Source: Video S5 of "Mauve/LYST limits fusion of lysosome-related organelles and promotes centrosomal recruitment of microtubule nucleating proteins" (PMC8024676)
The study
The authors ask what Mauve, the fly counterpart of human LYST (mutated in Chediak-Higashi syndrome), does in lysosome-related organelles and in mitosis of the early embryo, using embryos laid by mauve mutant mothers.

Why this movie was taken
To follow nuclear division cycles live at the cortex of the syncytial embryo, where all nuclei share one cytoplasm. The embryo expresses Ub-Tubulin-RFP (red, microtubules) and Ub-Fzr-GFP (green, centrosomes and nuclei). If this is Video S5, the mother was mv-ros over a deficiency (mv ros/Df). The file shows no genotype label; companion movies show wild-type and mv 3/Df embryos, so the genotype is not certain. Single panel, spinning disk confocal, one image every 2 min; the printed clock is hh:mm and runs from 00:00 to 02:18. No scale bar is visible in the frames supplied.

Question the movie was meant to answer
How do nuclei, centrosomes and microtubules at the embryo surface behave over successive division cycles, in number, position, timing and appearance?

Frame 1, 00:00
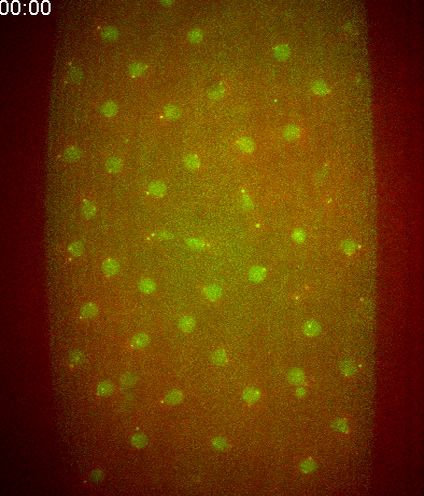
This is a syncytial Drosophila embryo, in which nuclei share one cytoplasm and divide rapidly without cytokinesis. Normally, nuclei reach the cortex around cycle 9-10 and divide there almost synchronously until cellularisation in cycle 14. Each carries a centrosome pair whose microtubules build the spindle and, together with cortical actin, keep neighbours apart. Fzr-GFP, a fusion of the APC/C activator Fzr (Cdh1), marks nuclei and centrosomes; Tubulin-RFP reports microtubules. The experiment asks whether this order holds when maternal Mauve is reduced, although the genotype here is unconfirmed.

The embryo is in interphase or approaching prophase: most nuclei are round and filled with Fzr-GFP, with one or two centrosomes at their rims, and tubulin is mostly diffuse, with no spindles. The forty-odd visible nuclei are widely spaced, suggesting an early cortical cycle, probably about 10. Yet they are unevenly distributed. On the sparser side, several centrosomes lie with no nucleus in focus beside them, a few nuclei are faint or drawn out toward a centrosome, and one small body sits against a larger nucleus. Centrosomes may have detached from nuclei, or nuclei may lie below the focal plane, still arriving or having sunk after an earlier faulty division; one frame cannot distinguish these.

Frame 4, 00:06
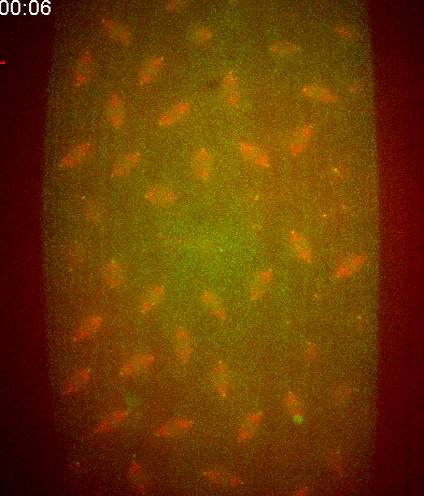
Nearly all the surface nuclei have entered mitosis together, as expected if mitotic Cdk1 activity rises through the shared cytoplasm. Over the first four minutes the nuclei swell, their centrosomes take up opposite sides and gather more tubulin, and nuclear Fzr-GFP fades toward the cytoplasmic level. Spindle assembly is then fast: by 00:06 tubulin fills most former nuclear regions as short bipolar spindles with Fzr-GFP at the poles, consistent with prometaphase or metaphase. Nuclear Fzr-GFP has probably dispersed as the envelope became permeable; its loss need not mean degradation.

A few bodies do not follow. The small body beside a larger nucleus still holds Fzr-GFP at its neighbour's spindle pole, and a fainter one nearby also lacks a spindle, so their envelopes probably remain closed. In the sparse region, one faint nucleus is gone by 00:02 and another, drawn out toward its centrosome, shrinks from view by 00:04, while the centrosomes stay. That favours nuclei leaving the focal layer, probably by sinking, over late arrival. No clear spindles form there. The misshapen central nuclei leave only a faint streak, their fate unclear.

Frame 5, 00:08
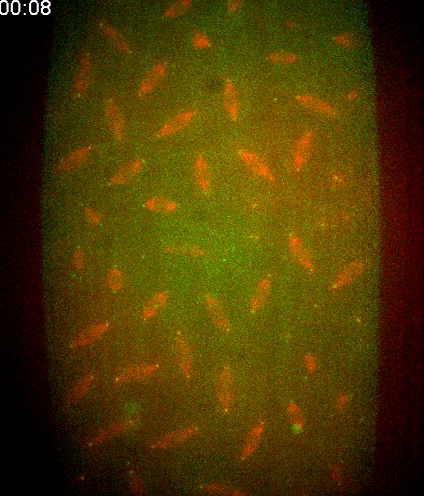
The spindles are maturing, and most nuclei are now in metaphase or just entering anaphase. In two minutes they have gained tubulin, lengthened modestly and tapered, with Fzr-GFP-marked centrosomes at or just beyond their tips. This fits continued microtubule assembly with outward sliding of the poles. Some spindles keep two dense halves around a paler middle, probably where chromosomes lie. Chromosomes are unlabelled and no separate daughters are visible, so anaphase is not proven.

The central streak noted earlier now looks like a long, weak spindle, so at least one misshapen nucleus there probably did enter mitosis, perhaps partly below focus. In the sparse region, one centrosome gathers a small tubulin aster but no spindle, so it can still organise microtubules without a visible nucleus. A few stubby tubulin bodies nearby could be small or tilted spindles. The two Fzr-GFP-retaining bodies persist beside spindle poles, still without spindles of their own, so they remain out of step with their neighbours.

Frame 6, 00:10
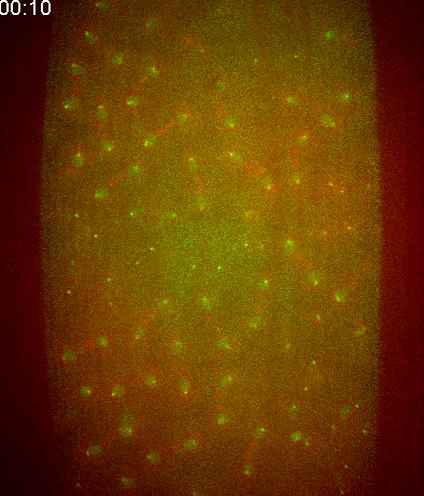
The nuclei have completed anaphase together and are now in telophase. Within two minutes most spindles have been replaced by paired daughter nuclei, each with a centrosome on its outer side, and several pairs are still joined by a thin tubulin remnant of the central spindle. Falling Cdk1 activity probably drives both the spindle disassembly and the rebuilding of nuclear envelopes; Fzr-GFP re-entering the daughters suggests that import has resumed.

Not every division restores two nuclei at the surface. Around the weak central spindle and the short spindles to one side of it, bright centrosomes now lie with little or no nucleus in focus. These nuclei may have failed to divide, sunk, or lost their centrosomes. In the sparse region, two nearby Fzr-GFP dots replace the single aster, probably a centrosome that has split, so the centrosome cycle seems to continue without a visible nucleus. The two Fzr-GFP-retaining bodies are now hard to tell from neighbouring daughters.

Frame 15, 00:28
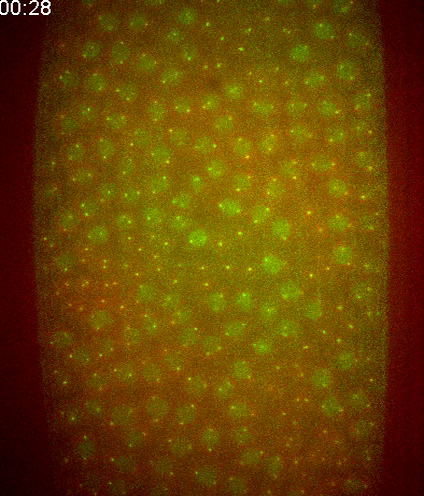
The embryo has run through one whole further nuclear cycle and is again in late interphase or prophase: nuclei are swollen, with separated centrosomes and no spindles. Metaphase at 00:08 and 00:20 gives a cycle of about 12 minutes, close to the companion wild-type embryo, so the oscillator and its synchrony look largely intact. Number is not: roughly 45 surface nuclei at 00:00 became only about 65-70 by 00:12 and 115-120 by 00:26, well short of two doublings.

The shortfall begins at mitotic exit. After the last telophase, stretched or bridged bodies formed where sisters had failed to separate, one where the small Fzr-GFP-retaining body had sat at a spindle pole, and other daughters re-formed small and faint. Most of these vanished before the next metaphase with no spindle in their place and their centrosomes left behind. This supports loss into the interior; in other embryos damaged nuclei sink into the yolk (PMC3154958), though sinking itself is not visible. Another stretched body followed the latest division.

Not every gap is permanent. Beside the first sparse region, faint flank nuclei built short spindles by 00:18 and left clear daughters by 00:24. Elsewhere free centrosomes have multiplied into a fairly regular array, so they duplicate without nuclei and their microtubule asters probably hold them apart.

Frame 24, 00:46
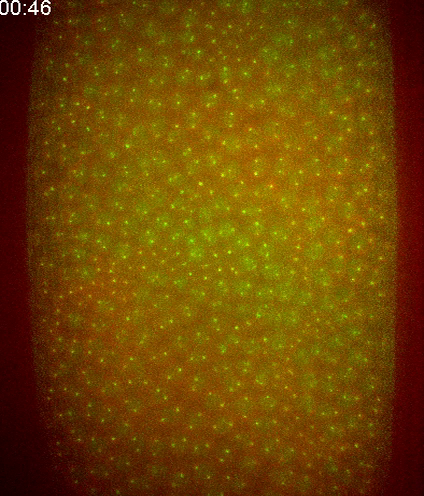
The embryo has completed a third mitosis and is now in the next interphase, probably cycle 13 if the movie began near cycle 10. Metaphase came at 00:34, 14 minutes after the last, so the cycle has lengthened slightly, as in the companion wild-type embryo at the same point. Mitosis itself was quick: spindles formed within about two minutes and had largely faded by 00:36, some regions ahead of others. By 00:38 small daughters had re-imported Fzr-GFP, soon each with a close centrosome pair; these have since separated around the nuclei, while tubulin stays diffuse.

Near the centre, a few bodies kept Fzr-GFP and built no clear spindle at metaphase, again out of step with their neighbours.

Nuclei are more numerous and crowded, yet free centrosomes lie among them and still fill the sparse belt, so the two cycles remain uncoupled there. Nuclear Fzr-GFP was clear at 00:38-00:42 and has since become diluted and faint beside the sharp centrosomes. Nuclei dimmed in the same way as they swelled late in the two earlier cycles, so this fading is not evidence of further loss.

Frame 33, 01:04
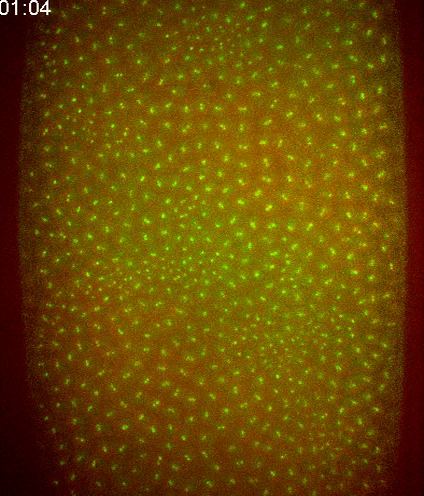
The embryo has passed through a fourth mitosis and is now in the next interphase, probably cycle 14 if filming began near cycle 10. Tubulin filled round nuclear regions by 00:52 and formed closely packed spindles at 00:54, 20 minutes after the last metaphase. By 00:56 they had thinned or gone over much of the surface while one flank kept them, so exit was staggered by about two minutes. The intervals so far, 12, 14 and 20 minutes, match the companion wild-type embryo (about 11, 13 and 20), so the oscillator's slowing looks normal. The many spindles also show that most of the faint nuclei at 00:46 were still present.

Across much of the surface, centrosomes regained strong Fzr-GFP by 00:58-01:00 as evenly spaced compact spots, many of which became close pairs by 01:04. Nuclei are barely visible beneath them, probably because centrosomes sit apically and the focus is high, so this is not evidence of loss.

Order fails in several patches, where smaller Fzr-GFP dots crowd irregularly. These are probably free centrosomes multiplied over successive cycles where nuclei went missing, now packed more densely than the earlier array.

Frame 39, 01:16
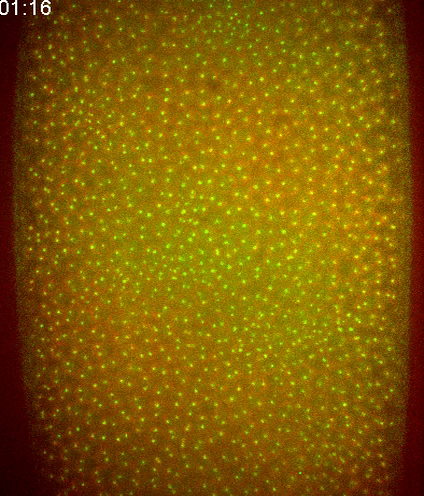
The centrosomes have separated while the embryo stays in interphase. The close Fzr-GFP pairs began to part by about 01:08, and by 01:16 most had become single compact spots spread fairly evenly over the surface, raising the number of distinct spots about 1.5-fold without any division. Microtubule motors and repulsion between asters probably drive the spacing.

No spindles have formed in the 22 minutes since the 00:54 metaphase, barely longer than the previous 20-minute interval, so a cell-cycle pause cannot yet be inferred. Full separation across the whole surface also preceded each earlier mitosis, so the embryo may instead be preparing another.

From about 01:12 the whole field brightens in both markers, so most of the tubulin rise cannot be read as new microtubules. Contrast around the centrosomes increases a little more than the cytoplasm, which may reflect asters gathering tubulin.

The irregular patches persist, but blend in more as pairs elsewhere split. Nuclei remain indistinct, so their loss cannot be judged here.

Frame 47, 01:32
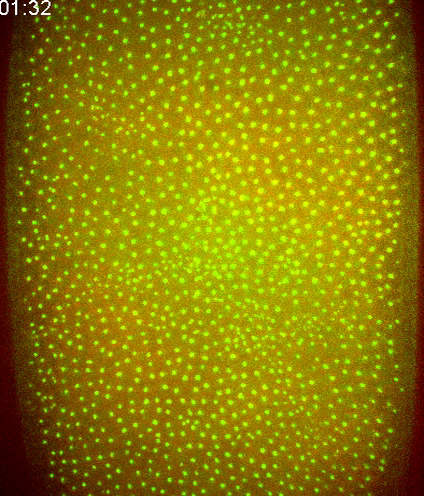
The embryo has gone through a fifth mitosis and entered a new interphase. Spindles appeared by 01:22, first over one side and the centre, were clearest at 01:24, 30 minutes after the last metaphase, and then faded regionally, again with that side ahead. Entry and exit therefore probably travelled as a wave; in other embryos waves run from the poles toward the middle (PMC3616919).

This division raises a question of number. The first four mitoses matched the companion wild-type embryo in interval, and the spacing after the fourth was close to wild type after its last filmed one, so this fifth may be a supernumerary mitosis 14. Embryos with a low nuclear-to-cytoplasmic ratio can add one, as haploid mh embryos do (PMC5374399), and earlier nuclear loss could have the same effect. A slower embryo filmed from cycle 9, now finishing mitosis 13, is the alternative.

By 01:30, first where spindles faded early, Fzr-GFP had gathered into compact bodies that cover the surface by 01:32. They are probably centrosomes recruiting Fzr as Cdk1 activity falls, perhaps unresolved pairs. They look larger and brighter than after earlier mitoses, but the whole field has brightened by about as much, so extra recruitment is not shown.

The irregular patches return as crowded smaller dots, probably free centrosomes that persist through mitosis. Near the centre, a few compact tubulin foci outlasted neighbouring spindles, possibly faulty ones.

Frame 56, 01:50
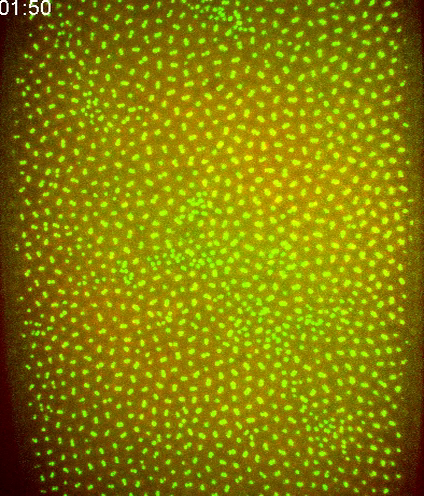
The embryo remains in interphase while its centrosomes resolve into pairs. The compact Fzr-GFP bodies stay nearly round until about 01:36, begin to elongate around 01:40, and by 01:50 many are two-lobed. Their number and spacing change little, so this is local separation of close centrosomes rather than another nuclear division. It supports reading the bodies at 01:32 as unresolved centrosomes rather than daughter nuclei.

The process is slower than before: bodies reached this elongation about 8-10 minutes after the 00:54 metaphase, but need 22-26 minutes after that at 01:24. No spindles have followed within 26 minutes. This fits entry into a long interphase, as at cycle 14, though the previous interval reached 30 minutes, so another mitosis is not excluded.

The irregular patches become sharper as their dots brighten, many remaining single and crowded. These are probably free centrosomes that parted earlier without a nucleus to hold partners together, and are now hemmed in by the surrounding ordered array. Nuclei and cell membranes are not resolved, so cellularisation cannot be judged.

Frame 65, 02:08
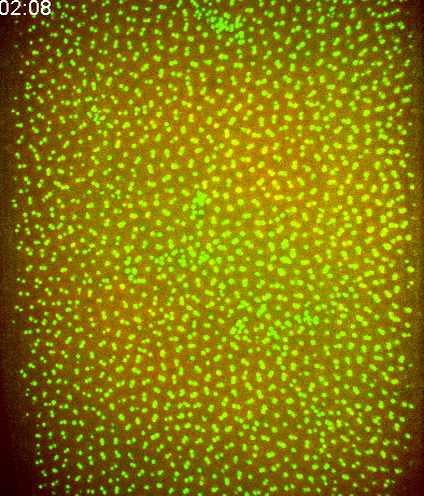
The embryo is still in interphase, and no spindles have formed in the 44 minutes since the 01:24 metaphase, well beyond the previous 30-minute interval. This strengthens the case that the rapid divisions have paused, as when Cdk1 is held inactive at cycle 14 in other embryos. The centrosome cycle continues within the pause. Until about 02:00 most Fzr-GFP bodies only become more clearly two-lobed; from then some partners part, raising the number of distinct spots by roughly a fifth by 02:08. The splitting is most obvious toward one flank, while elsewhere partners stay close.

The irregular patches change too. The free centrosomes near the centre draw gradually into tighter clumps, while other patches break into small groups, thin out or blend into the array. Pairs now lie closer around these sites, so the ordered units are probably closing in on regions without nuclei. Cortical contraction or forming cell membranes could drive this, or the free centrosomes' asters may have weakened and lost their repulsion. Some dots may also have left the focal plane. Tubulin stays diffuse and no membranes are marked, so cellularisation remains untested.

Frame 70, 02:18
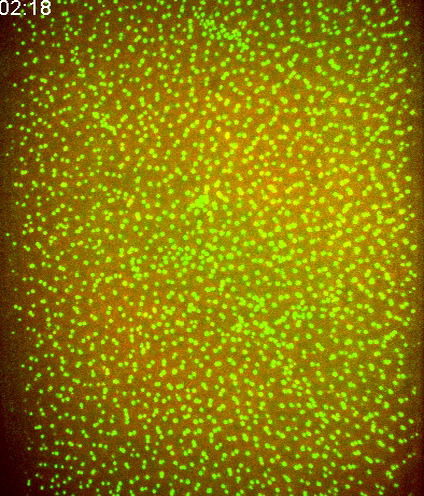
The embryo remains in interphase, with no spindles 54 minutes after the 01:24 metaphase, so a lasting pause like that of cycle 14 is still the best reading. What advances is centrosome separation: two-lobed Fzr-GFP bodies across much of the surface part into neighbouring spots, extending what began toward one flank. Distinct spots rise by nearly another fifth in ten minutes without a nuclear division. Motors and microtubules probably push partners apart over each nucleus. Separation also preceded every earlier mitosis here, so preparation for another remains possible.

As pairs open, their regular lattice loosens and spacing becomes uneven. Separation alone could cause this, but cell movements or a tissue-shape change could add to it; without a membrane marker, neither can be tested.

One central clump of probable free centrosomes stays tight, while other patches persist as loose strings or merge with the parted pairs. The closing-in I proposed at 02:08 is therefore local at best. These centrosomes outlast the loss of nuclei from the surface layer and the end of the rapid divisions.

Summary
In the syncytial embryo, nuclei share one cytoplasm, so cyclical Cdk1 activity drives them through mitosis nearly together while centrosomes organise spindles and spacing. The embryo completed five mitoses, with metaphases near 00:08, 00:20, 00:34, 00:54 and 01:24. Intervals lengthened from 12 to 14, 20 and 30 minutes, then no spindle formed for 54 minutes, consistent with a cycle 14-like pause. The first three intervals match the companion wild-type embryo (about 11, 13 and 20). The fifth mitosis is therefore either an extra one or mitosis 13 of a slower embryo filmed from cycle 9.

Some divisions failed to restore surface nuclei. At 00:00 centrosomes already lay without visible nuclei, and two faint nuclei disappeared within four minutes. After telophase at 00:10, stretched, bridged and small nuclei re-formed, and most vanished before the next metaphase, leaving their centrosomes. Nuclei rose only from about 45 to 65-70 and then 115-120 over two mitoses. Sinking of failed nuclei, as in nuclear fallout, is the likeliest cause but was not seen directly. Free centrosomes multiplied, forming crowded patches by 01:04 that persisted through the last mitosis. During the final interphase, the ordered centrosomes separated slowly from about 01:40, while some patches tightened into clumps at 02:08-02:18.

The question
The movie answers partly. Timing is clear: divisions are nearly synchronous, with regional waves of exit by 00:56 and 01:26, progressively slower, then stop. Spindles are mostly bipolar, but some are weak or short (00:06-00:10). Position is clear early: nuclei are unevenly spaced at 00:00, and centrosomes without visible nuclei appear at 00:00 and 00:10, then as irregular patches at 01:04, 01:32 and 02:18. So centrosomes can duplicate where nuclei are missing. Nuclear number is reliable only early, because nuclei become indistinct from about 00:46. Chromosomes and depth are not shown, so missegregation and sinking are inferred. The companion wild-type embryo keeps a largely regular lattice without comparable gaps, whereas the mv 3/Df embryo also shows a region with free centrosomes and few nuclei. That fits a Mauve defect, but the genotype here is unconfirmed and each condition is a single embryo.

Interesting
1. Free centrosomes space out early (00:28) but some clump late (02:18); small groups also gather late in the mv 3/Df movie. Their asters may lose repulsion, or forming cell membranes may herd them. The change is clear; the cause is a guess. Imaging EB1-GFP with membrane and actin markers, then inhibiting actin or microtubules at this stage, would separate these.

2. After the fourth mitosis the centrosome units were spaced about as closely as in the wild-type embryo after its last filmed mitosis, yet this embryo divided again 30 minutes later (01:24) and became denser. Nuclear loss may have lowered the nuclear-to-cytoplasmic ratio enough to permit an extra division, as haploid mh embryos add one (PMC5374399). Confidence is low to moderate, because the scale is not printed and the wild-type movie ends 14 minutes after its last metaphase. Filming both genotypes with a histone marker from cycle 8 to gastrulation would settle it. Overexpressed Fzr-GFP should be controlled for, since endogenous Fzr is not expressed at this stage (PMC5007356).

3. A few bodies kept Fzr-GFP and formed no spindle while neighbours divided (00:06, near 00:34). They may be micronuclei or damaged nuclei insensitive to the shared Cdk1 signal. One sat at a spindle pole whose daughters then re-formed as a bridged body and were lost (00:12-00:18). Confidence is low to moderate. Histone and nuclear-envelope markers plus DNA-damage staining would identify them.

